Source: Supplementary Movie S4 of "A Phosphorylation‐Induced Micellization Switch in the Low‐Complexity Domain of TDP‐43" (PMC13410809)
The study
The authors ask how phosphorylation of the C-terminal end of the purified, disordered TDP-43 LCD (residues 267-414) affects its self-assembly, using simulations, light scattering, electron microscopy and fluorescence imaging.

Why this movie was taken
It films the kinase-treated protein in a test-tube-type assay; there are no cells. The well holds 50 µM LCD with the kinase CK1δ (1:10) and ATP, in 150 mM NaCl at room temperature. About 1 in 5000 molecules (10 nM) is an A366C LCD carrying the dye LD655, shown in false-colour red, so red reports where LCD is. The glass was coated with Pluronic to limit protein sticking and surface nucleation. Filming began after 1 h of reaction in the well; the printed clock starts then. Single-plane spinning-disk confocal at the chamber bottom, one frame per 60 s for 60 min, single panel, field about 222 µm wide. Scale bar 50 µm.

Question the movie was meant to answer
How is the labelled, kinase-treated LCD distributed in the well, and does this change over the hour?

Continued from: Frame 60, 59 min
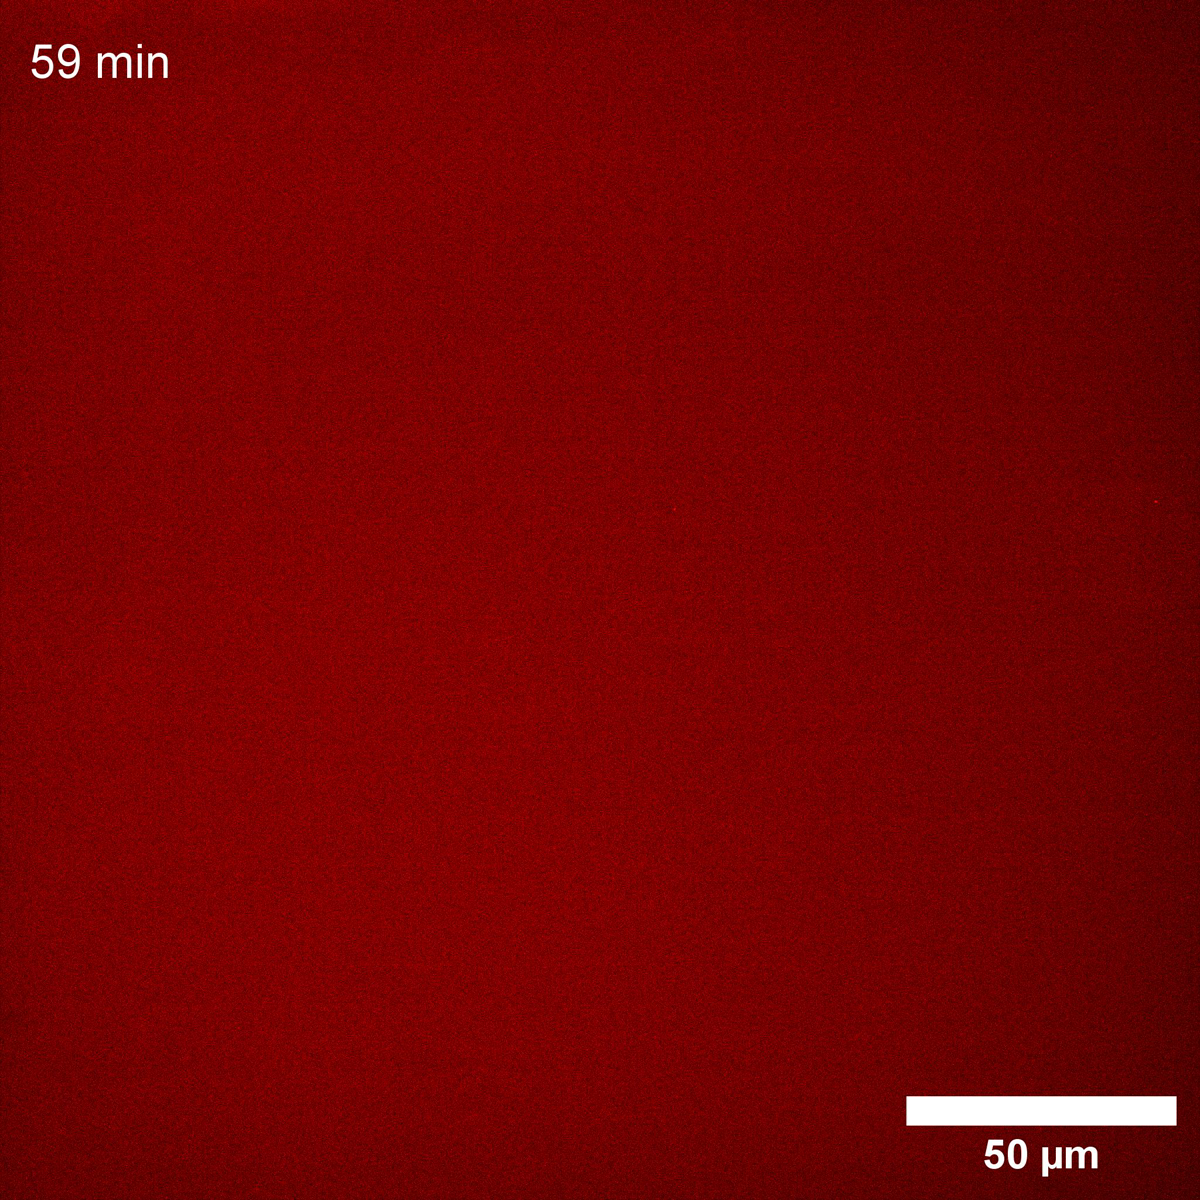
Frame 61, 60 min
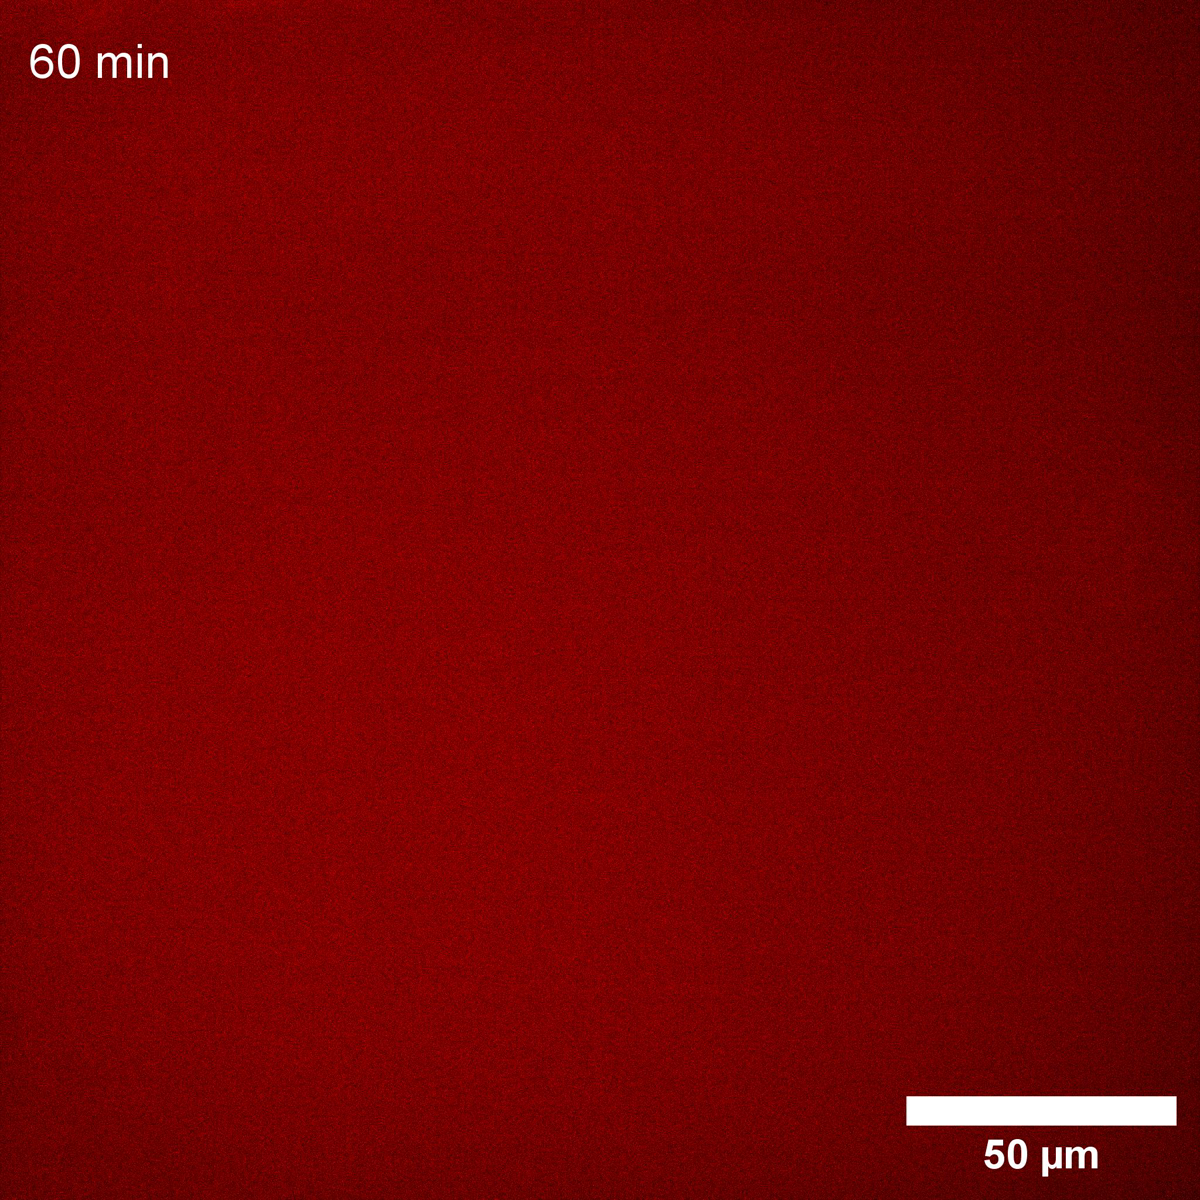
The TDP-43 LCD stays dissolved through the final minute, two full hours into the kinase reaction, with no droplet, clump or fibrous aggregate in the solution or on the glass. Neither of the specks seen at 59 min remains.

The labelled protein is smooth again where those specks lay. A growing aggregate fixed to the glass should have stayed in place and probably brightened, so neither speck looks like the start of surface assembly. They could have been camera events, or small clusters that drifted through the thin optical slice, since a submicrometre particle can leave focus within seconds. The specks at 26, 32 and 41 min vanished in the same way, and their number does not build up steadily through the hour. The kinase-treated LCD thus shows no lasting micrometre-scale droplet, clump or fibre during the filmed hour. Submicrometre clusters and slower fibril formation remain untested.

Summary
The TDP-43 LCD is a disordered chain held in solution or drawn into assemblies by the balance between weak, sticky contacts among chains and their interactions with water. In other work, the unmodified domain often condenses into droplets at similar concentration and salt, and can later harden into solid aggregates. Here CK1δ and ATP had already acted for an hour before filming, presumably adding negatively charged phosphates.

At 0 min the labelled LCD was evenly dissolved just above the glass. It stayed so at 6, 27, 43 and 60 min, with no droplets, fibrous aggregates or visible surface film. The whole field brightened by about 4% in the first minute, then dimmed by about 4.5%, mostly within the first half hour, before levelling off. Sharp half-micrometre specks appeared at 26, 32, 41 and 59 min, each in one frame only, and one very faint stationary speck never grew. Phosphates probably weaken chain-to-chain attraction at close range by favouring contact with water, as simulations of phosphate-mimicking residues suggest (PMC9016352), but the movie does not show phosphorylation itself.

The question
The kinase-treated LCD is distributed uniformly through the imaged plane, and this does not visibly change over the hour. The movie answers this clearly for droplets and other micrometre-scale assemblies: 0 min shows the starting state, 6, 27 and 43 min show no passing phase of assembly, and 60 min shows the same smooth signal two hours into the reaction. The broad dimming toward the edges persists throughout and is probably illumination. The paper's companion film of unphosphorylated LCD, at the same concentration and salt, is a strong contrast: droplets about 2 µm across already dot the field at 0 min, covering about 6% of it, and they grow and fuse to cover over a third by the end. An LCD dense phase is therefore easy to see with this dye. The movie answers only partly for smaller scales, because sparsely labelled oligomers could be invisible, and it samples one plane once a minute. Nor can the pair of films alone separate phosphates from ATP or bound kinase.

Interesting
First, the LCD shows no passing condensation between one and two hours of reaction. In other work two or four phosphate-mimicking charges hardly change its condensation at this salt (PMC10996529), so lasting solubility probably needs more phosphates, or the stronger charge of real ones. My confidence in the absence is high, but in this explanation low. Filming from kinase addition, with mass spectrometry of phosphate number and site, would test it.

Second, the dissolved signal falls by about 4.5% after 1 min, along a curve that slows with a time constant of about 12 min. Illumination drift is likely, because a similar-sized brightening came just before and the whole field dims together, but a little protein sticking to nearby surfaces could do the same. Confidence in either is low, though a large drain into aggregates is unlikely. Measuring soluble LCD after centrifugation, with a dye-only well to track the lamp and with ATP-only and inactive-kinase controls, would separate these and test phosphorylation itself.

Third, six sharp specks appear in four frames, at 26, 32, 41 and 59 min, well above the noise. They could be short-lived or drifting clusters crossing the focal plane, or camera events; confidence that they are biological is low. Faster imaging with denser labelling, a protein-free well, and light scattering or electron microscopy of the same sample could tell these apart, and following it for days would test slow fibril formation.

